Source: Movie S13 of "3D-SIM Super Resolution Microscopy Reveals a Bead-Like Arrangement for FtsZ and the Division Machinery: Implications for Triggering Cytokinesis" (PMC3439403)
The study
The authors use 3D-structured illumination and deconvolution fluorescence microscopy to look at how division proteins are arranged at the division site in two bacteria, rod-shaped Bacillus subtilis and spherical Staphylococcus aureus. The main protein is FtsZ, which forms the Z ring; others are also imaged.

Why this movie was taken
It follows a second division protein, EzrA, in live S. aureus. In strain SA126 the normal ezrA gene is replaced by a functional ezrA-gfp fusion under its native promoter, so green shows EzrA. There is no membrane or cell-outline marker. S. aureus divides in three planes, so division rings can lie at any angle to the viewer. Cells were grown in L-broth at 37°C. Single panel; conventional wide-field images, deconvolved (OMX Blaze), one every 10 s. The caption says 1 min in total, but the printed clock runs from 0 to 2 min 50 s over 18 frames. Scale bar 1 µm; the coloured bar at lower right is a time indicator.

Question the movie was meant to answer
How is EzrA distributed at the division site, and does this distribution change or stay the same over time?

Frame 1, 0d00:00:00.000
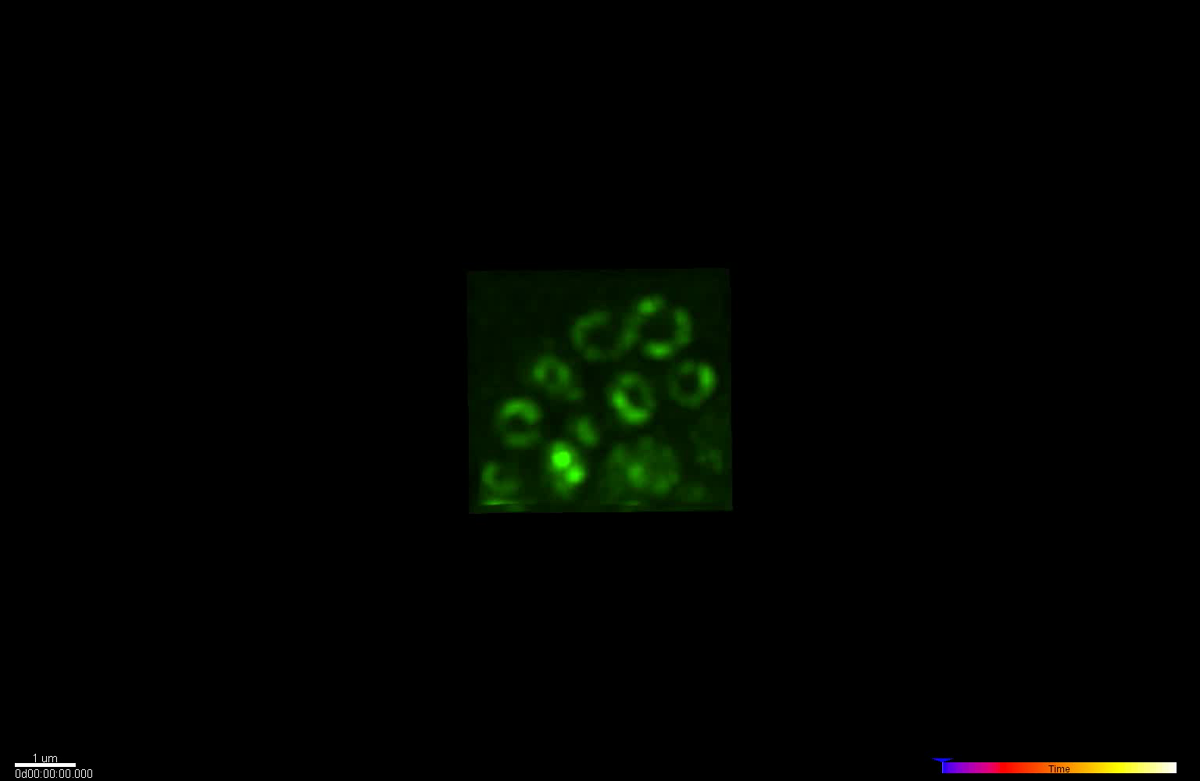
Dividing *S. aureus* cells have assembled EzrA at their division sites, and the EzrA in these rings is unevenly spread. EzrA is a membrane-anchored protein that, from other work, binds FtsZ and helps connect the cytoplasmic Z ring to the enzymes building the septal wall. FtsZ polymers continually exchange subunits, and the ring narrows as the septum closes inward like an iris. Because EzrA-GFP replaces the native protein and is functional, its signal reports where the cell's own EzrA sits.

Several rings face the viewer, roughly 0.6 to 1 µm across. The smaller ones are probably further constricted, although tilt and differences in cell size could contribute. Around most rings, EzrA is concentrated in arcs or beads separated by weaker stretches, and some look like open horseshoes. A tilted or partly out-of-focus ring could mimic such a gap, but the more complete rings are patchy too. One cell holds two intense foci, perhaps a ring seen edge-on or a nearly closed septum; a larger neighbour has only diffuse, mottled EzrA, possibly membrane seen face-on or not yet gathered into a ring.

One frame cannot tell a fixed scaffold from a moving one. The 10 s series tests whether these EzrA-rich regions stay put or redistribute faster than the ring constricts.

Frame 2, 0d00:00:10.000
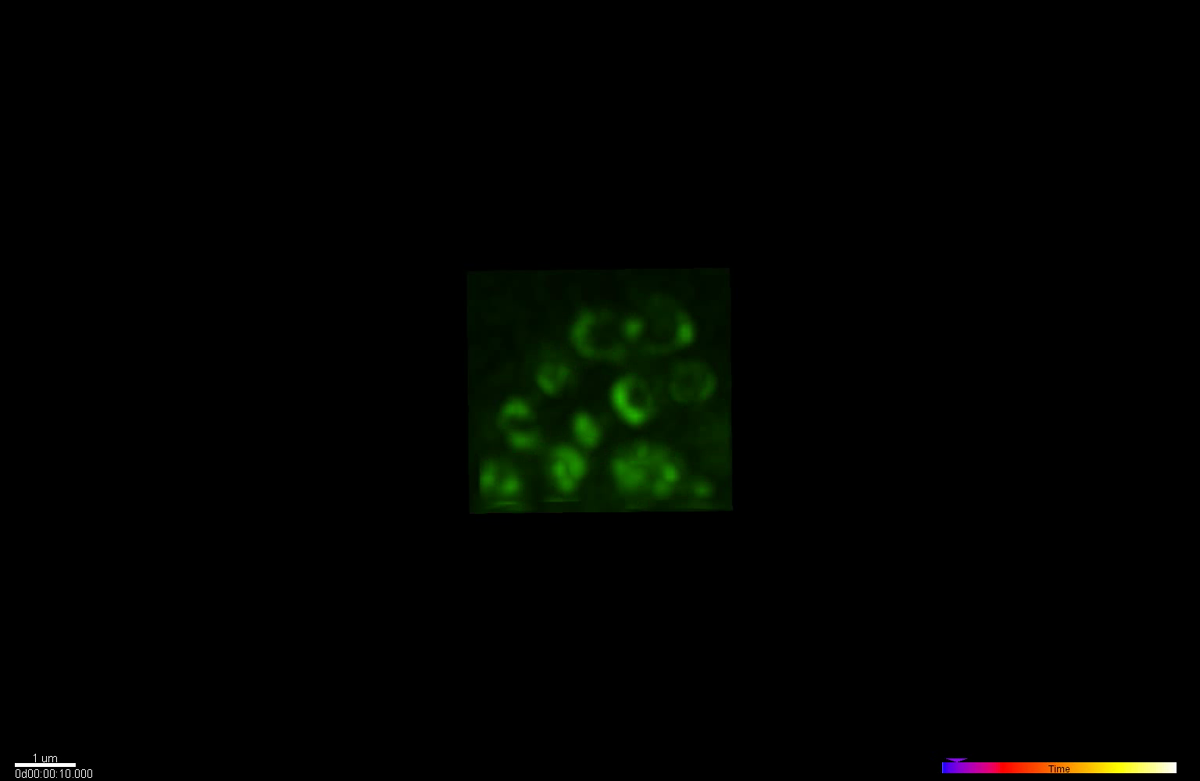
EzrA is redistributing within division rings whose outlines have barely changed. In 10 s the large ring loses its strong lower arc but keeps signal on the side away from its neighbour, and a focus now sits where the two large rings meet. The smaller ring beside them loses its dominant arc and is left faint and more even. The centres of both dimmed rings fill in at the same time, so defocus probably accounts for part of their loss. The central ring stays as bright overall and keeps its EzrA-rich flank, so rearrangement is not equal everywhere.

Constriction takes minutes, so it is too slow to explain this. EzrA could unbind, diffuse in the membrane and rebind as the FtsZ beneath it turns over; *E. coli* and *B. subtilis* Z rings exchange half their FtsZ in about 8–9 s [PMC5256927]. Or EzrA patches could travel, since in other *S. aureus* work they move around new division sites with treadmilling FtsZ [PMC10994846]. Bleaching alone would not strengthen the small body near the centre or the patches in the large diffuse cell.

The two intense foci have given way to a mottled, loop-like patch, so they were not a lasting pair; a tilted or edge-on ring still fits.

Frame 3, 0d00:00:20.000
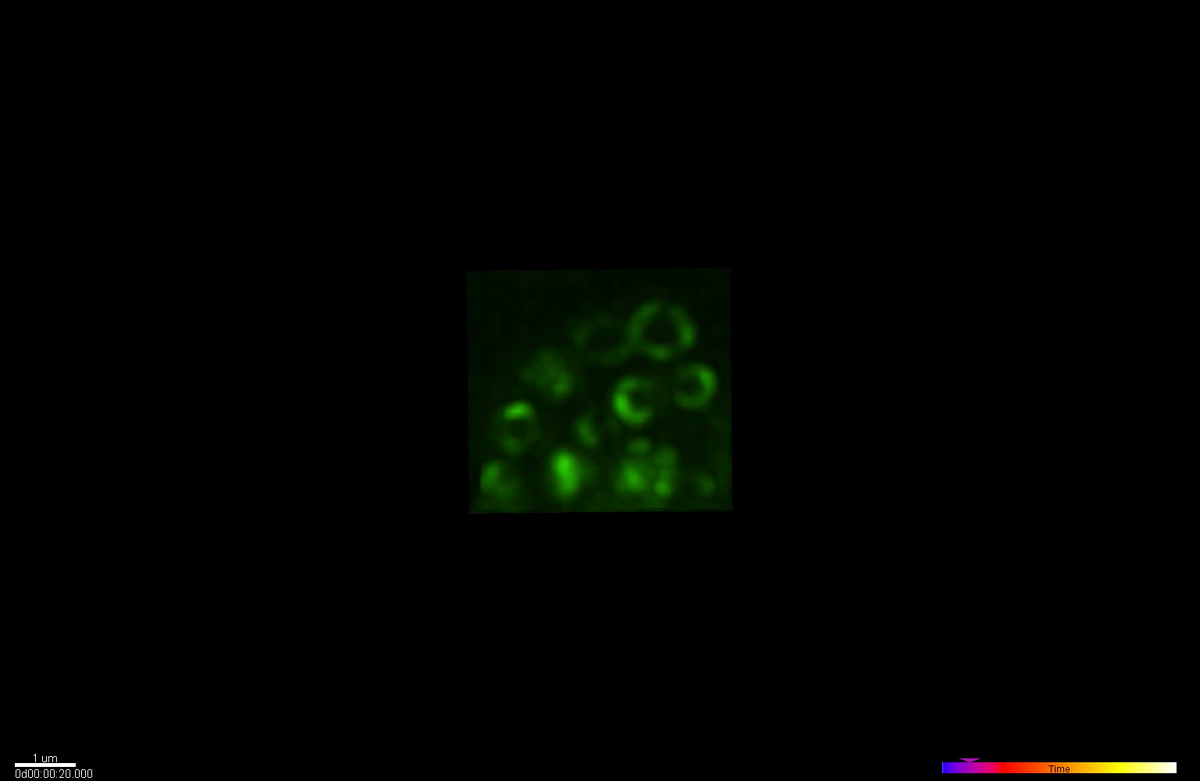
EzrA shifts from one side of a ring to another within 10 s. The leftmost ring shows this best: one arc strengthens as the opposite arc falls to less than half, while the ring as a whole dims only slightly. Bleaching or steady disassembly cannot strengthen an arc like this; rebinding of EzrA from the membrane pool, or its movement along the ring, probably can. The central ring again keeps its EzrA-rich flank.

Two rings that had dimmed also recover. The faint, even ring regains a strong arc on its outer flank, and the large ring beside it fills in to become nearly continuous though still uneven, so their EzrA had not been lost for good. Both rings also regain clear centres, so a return to focus probably explains part of this.

The large ring's neighbour fades as that ring fills. A uniform brightness change would not give opposite responses, but slight tilting or differing focal heights could. Separate cells do not share EzrA, so this is not a transfer between them.

The mottled patch has become one intense elongated body, as an edge-on ring would look; rocking or refocusing could explain its changes.

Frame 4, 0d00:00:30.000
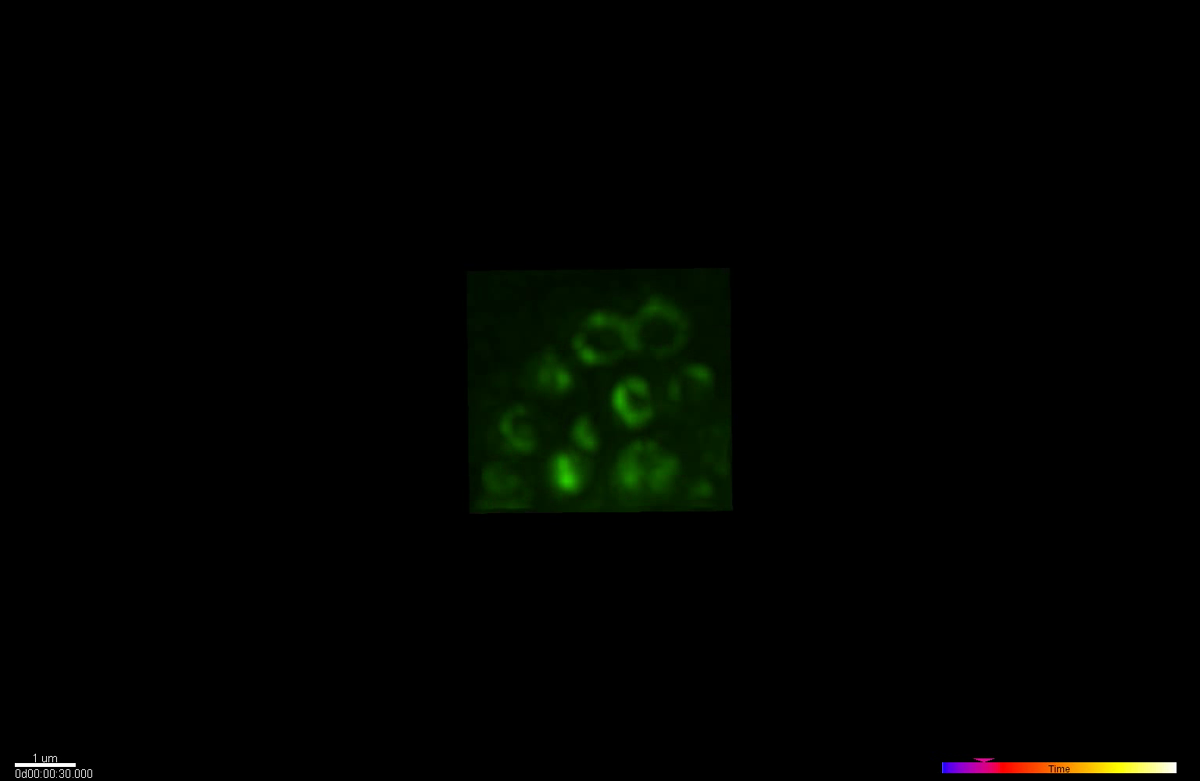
EzrA keeps redistributing within individual rings, and an EzrA-rich arc can be lost within 10 s. The leftmost ring loses the arc that dominated it, and its remaining EzrA now forms a weaker horseshoe along the adjoining flank and far end. The ring at the right edge shrinks to a cap and a faint spot. In the elongated body, the EzrA peak shifts from one end to the other while the body stays in place, as expected if EzrA rearranges within a ring seen edge-on.

The central ring again keeps its rich flank but gains EzrA on its open side and is nearly closed. EzrA-rich regions therefore probably persist for different times, perhaps depending on how long the underlying FtsZ clusters last.

The two large touching rings reverse: the faint one regains patches as its neighbour becomes dim and even. Local exchange with the membrane pool could do this, but such whole-ring swings also fit the pair rocking through focus, so within-ring shifts are the stronger evidence.

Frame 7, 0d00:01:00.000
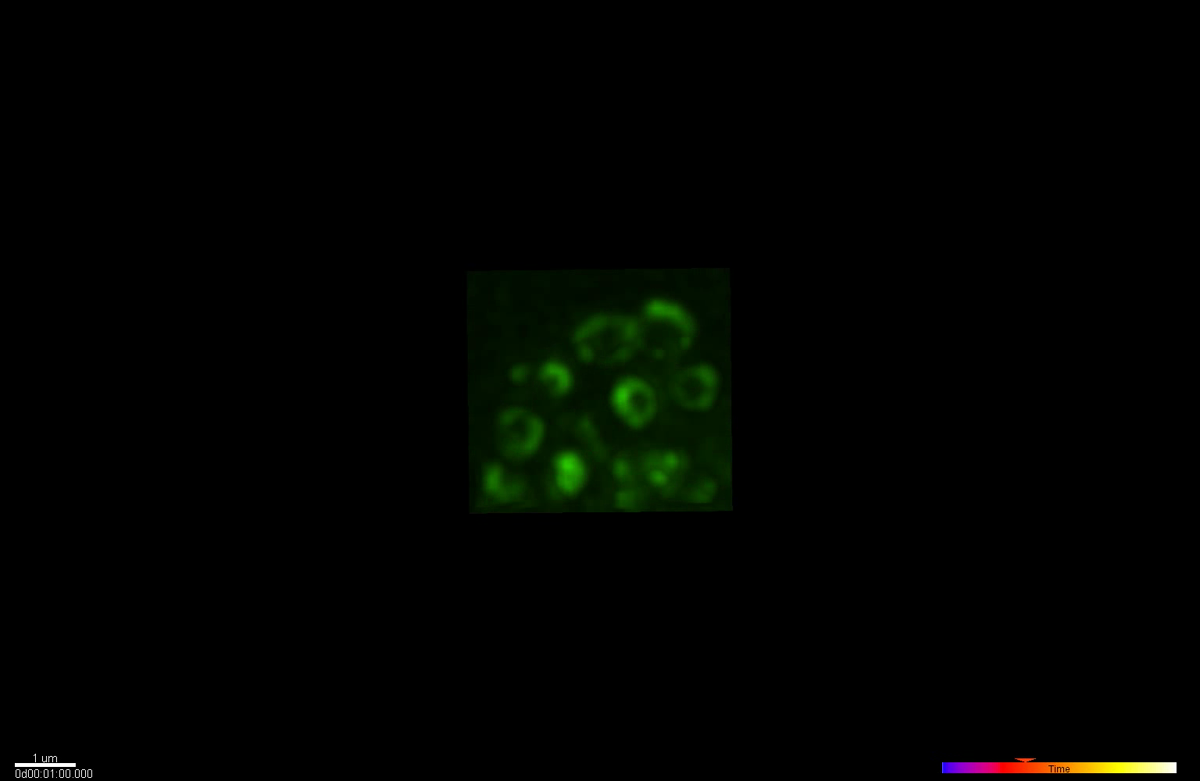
EzrA empties from parts of a ring and refills them within 10 to 20 s, so the gaps are temporary and the division site itself endures. The central ring shows this best: it closes, opens into a horseshoe with two EzrA-rich foci, then closes again 10 s later with almost the same outline. Its rich flank stays throughout, so a relatively stable region probably coexists with a fast-exchanging one.

The leftmost ring reduces to two opposite caps, then reappears complete and strongest on the flank that had been open. The right-edge ring also returns whole, so its earlier cap was not a ring being lost; tilt or focus could explain part of both changes.

The outer large ring gains an arc that lasts at least 20 s and spreads along its far side, by lateral movement or new binding. The small upper-left body sharpens into a crescent, while EzrA in the large diffuse cell breaks into foci without forming a clear ring.

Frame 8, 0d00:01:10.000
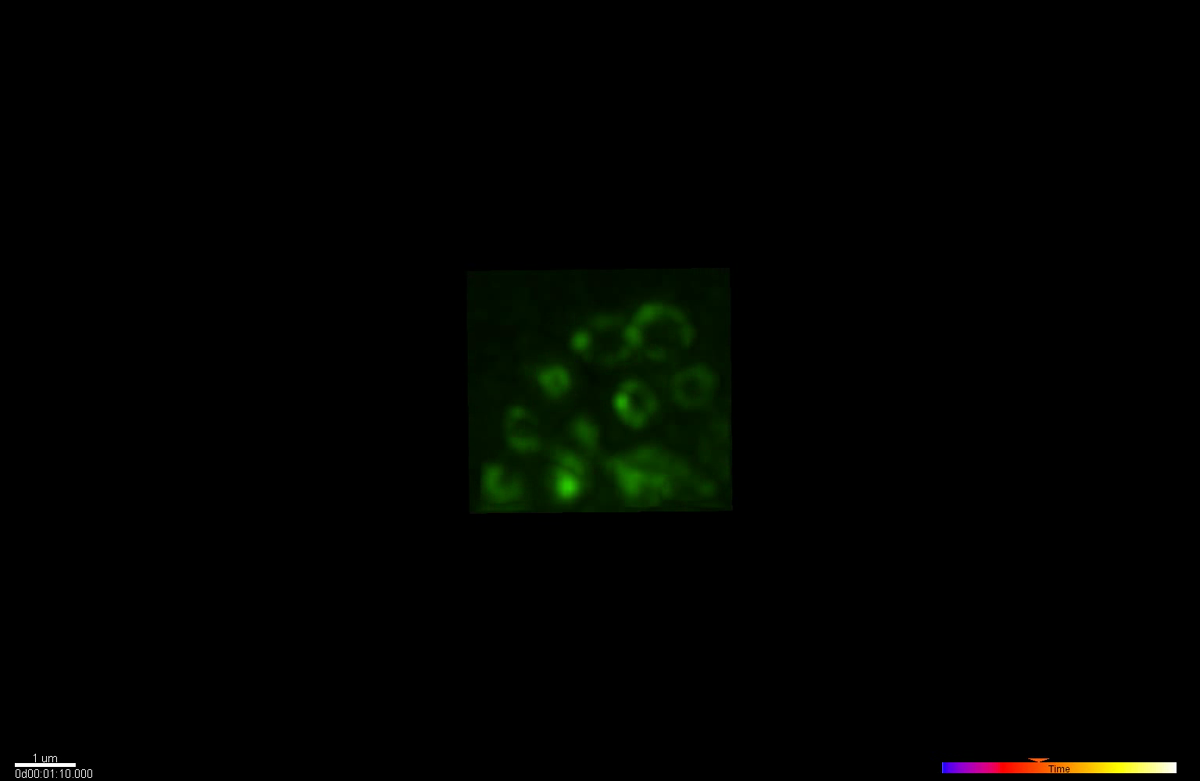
EzrA continues to exchange around rings that stay in place, and its stable regions are themselves uneven. In the central ring, the long-lived rich flank contracts to one compact focus while the rest thins but stays closed, so perhaps only a small core there persists and the EzrA around it turns over quickly.

The outer large ring's arc weakens at its crest as EzrA appears on the flank facing its neighbour. That neighbour dims except for a new focus at its far end. Lateral movement or unbinding and rebinding would both fit. The right-edge ring loses its rich arc and becomes faint and even. The leftmost ring is reduced to a small cap and a larger arc, joined by a faint flank, and looks narrower, too abruptly for septal closure, so tilt or focus probably contributes.

The small upper-left crescent closes again into a compact ring about 0.5 µm across. This body was already a small ring at 0 s and blurred between, so a ring is coming back into view rather than forming now; its small size still suggests a late septum. In the large diffuse cell the foci blur back into a broad patch, so they were not lasting steps toward a ring.

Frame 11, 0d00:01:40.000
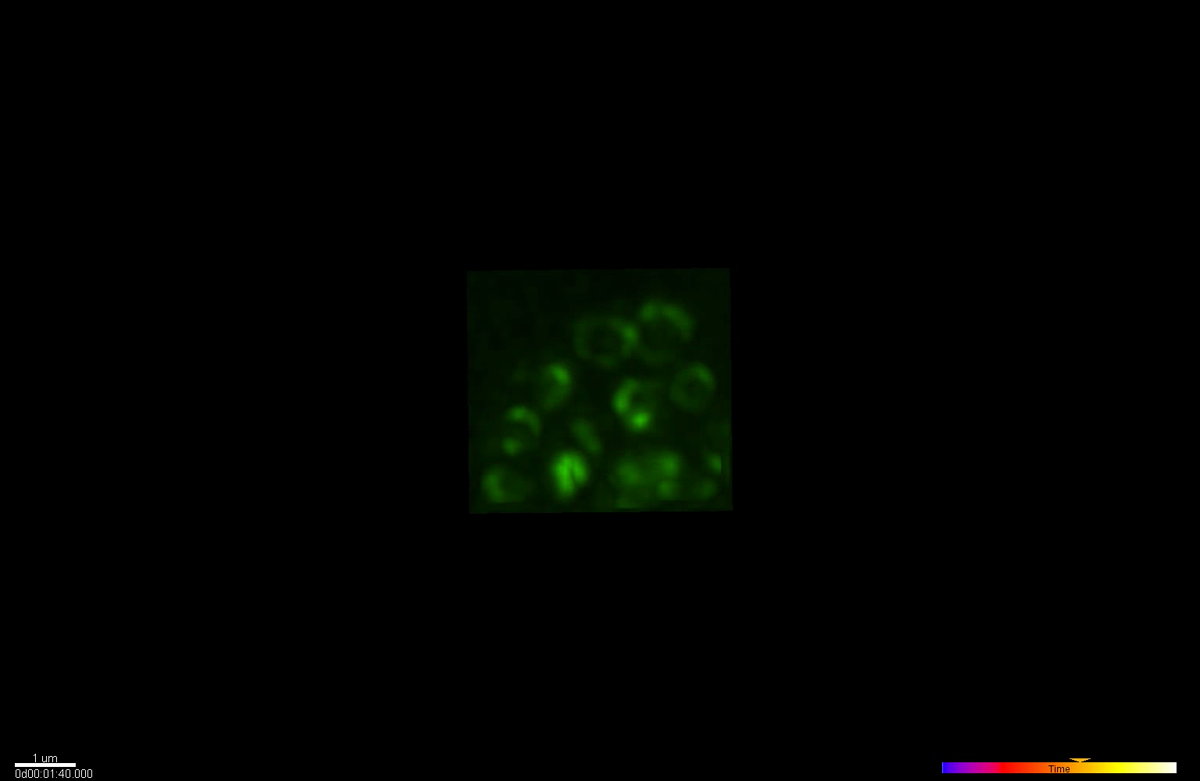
EzrA-rich regions keep changing position around rings that do not measurably constrict. In the central ring, the compact focus on the rich flank spreads into an arc within 10 s. EzrA then builds up around the adjoining end and finishes as a strong focus at one tip of a horseshoe. The flank stays moderately rich, but my idea of a small persistent core there now looks wrong. Sliding with treadmilling FtsZ could produce this, but so could release and rebinding; 10 s steps cannot separate them.

The right-edge ring rebuilds an arc on its outer flank that lasts about 20 s, even as the rest fades and returns. The inner large ring becomes continuous after losing its far-end foci, while its neighbour thins to one weak arc. The leftmost ring refills, then splits into an arc and a focus.

The small upper-left ring opens into an elongated crescent, which weakens my late-septum reading. The elongated body resolves into two parallel bands, perhaps the two sides of a tilted ring.

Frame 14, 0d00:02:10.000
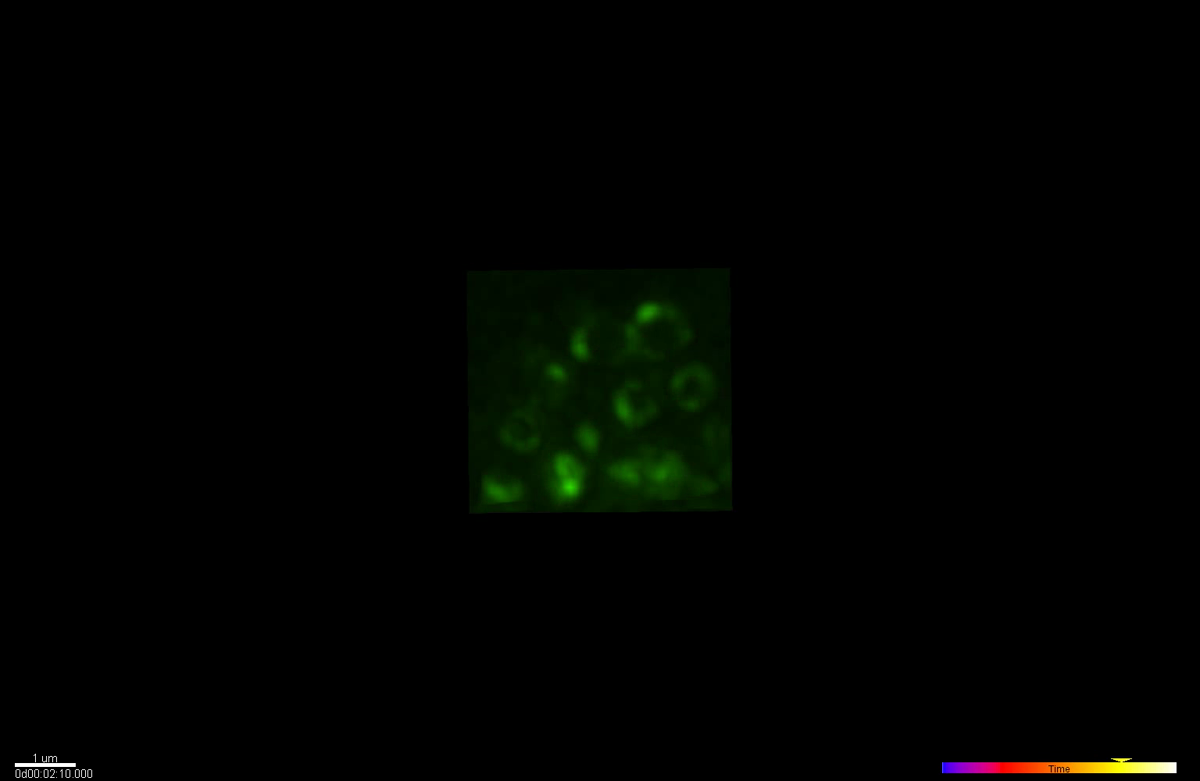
EzrA-rich patches form and dissolve within about 10 to 20 s, while the division rings keep nearly the same diameter. In the central ring, the tip focus strengthens and spreads along the adjoining end, then is gone 10 s later, leaving the original flank richest again. That flank is therefore probably a preferred binding site, perhaps over denser FtsZ, rather than a fixed block of EzrA, though a steady tilt could also favour it.

In the large diffuse cell, EzrA draws in from a broad mottled disc to two foci joined by a band. The strong signal narrows from about 0.9 to 0.5–0.6 µm deep but still spans about 1.1 µm across the cell, and it stays that way for all three frames. This could be a new ring gathering and seen edge-on, or a different level of the cell coming into focus.

The inner large ring breaks into beads, then keeps one strong patch on the flank away from its neighbour. In the outer ring, EzrA shifts from the crest and far side toward the near flank, ending as a crest-side focus. The leftmost ring goes from arc to beads to two foci, then becomes a faint, closed ring, so its gaps were not permanent breaks.

Most cells brighten and then dim together, so focus or bleaching may affect total signal; the changing patterns within rings are better evidence of exchange. The small upper-left body shrinks to one focus, too abruptly to take as septal closure.

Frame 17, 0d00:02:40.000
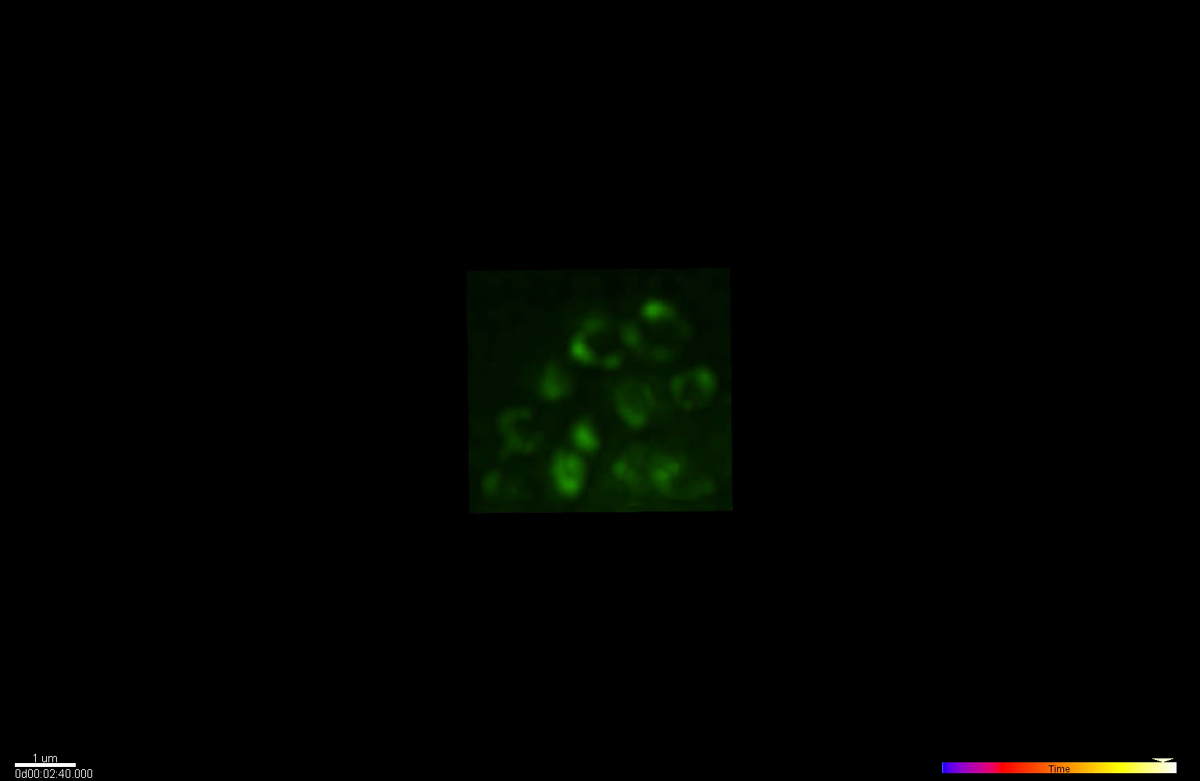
EzrA is still rearranging within rings that hold their size. The right-edge ring gives the cleanest evidence: its EzrA-rich arc forms on the outer flank, switches to the inner flank, then returns outward in successive 10 s steps, while the ring's total signal hardly changes. Release and rebinding, or movement with FtsZ filaments, could do this.

In the central ring, EzrA gathers from the rich flank toward one end within 10 s. The ring then becomes dim and fairly even, but its centre fills in and stays filled at 2 min 40 s. It has therefore probably gone out of focus, and this does not show that the favoured flank has lost its EzrA.

The outer large ring keeps its crest focus while its near flank fills, empties and partly refills, so patch lifetimes differ even within one ring. The inner large ring fades, returns nearly whole, then splits into patches; its opposite swings with its neighbour still allow for rocking.

In the large diffuse cell the two foci merge into one bar about 0.35 µm thick, then spread into patches again, so any ring gathering there is not yet settled, or the cell is shifting in focus. The small upper-left body broadens again, confirming that its single focus was not septal closure.

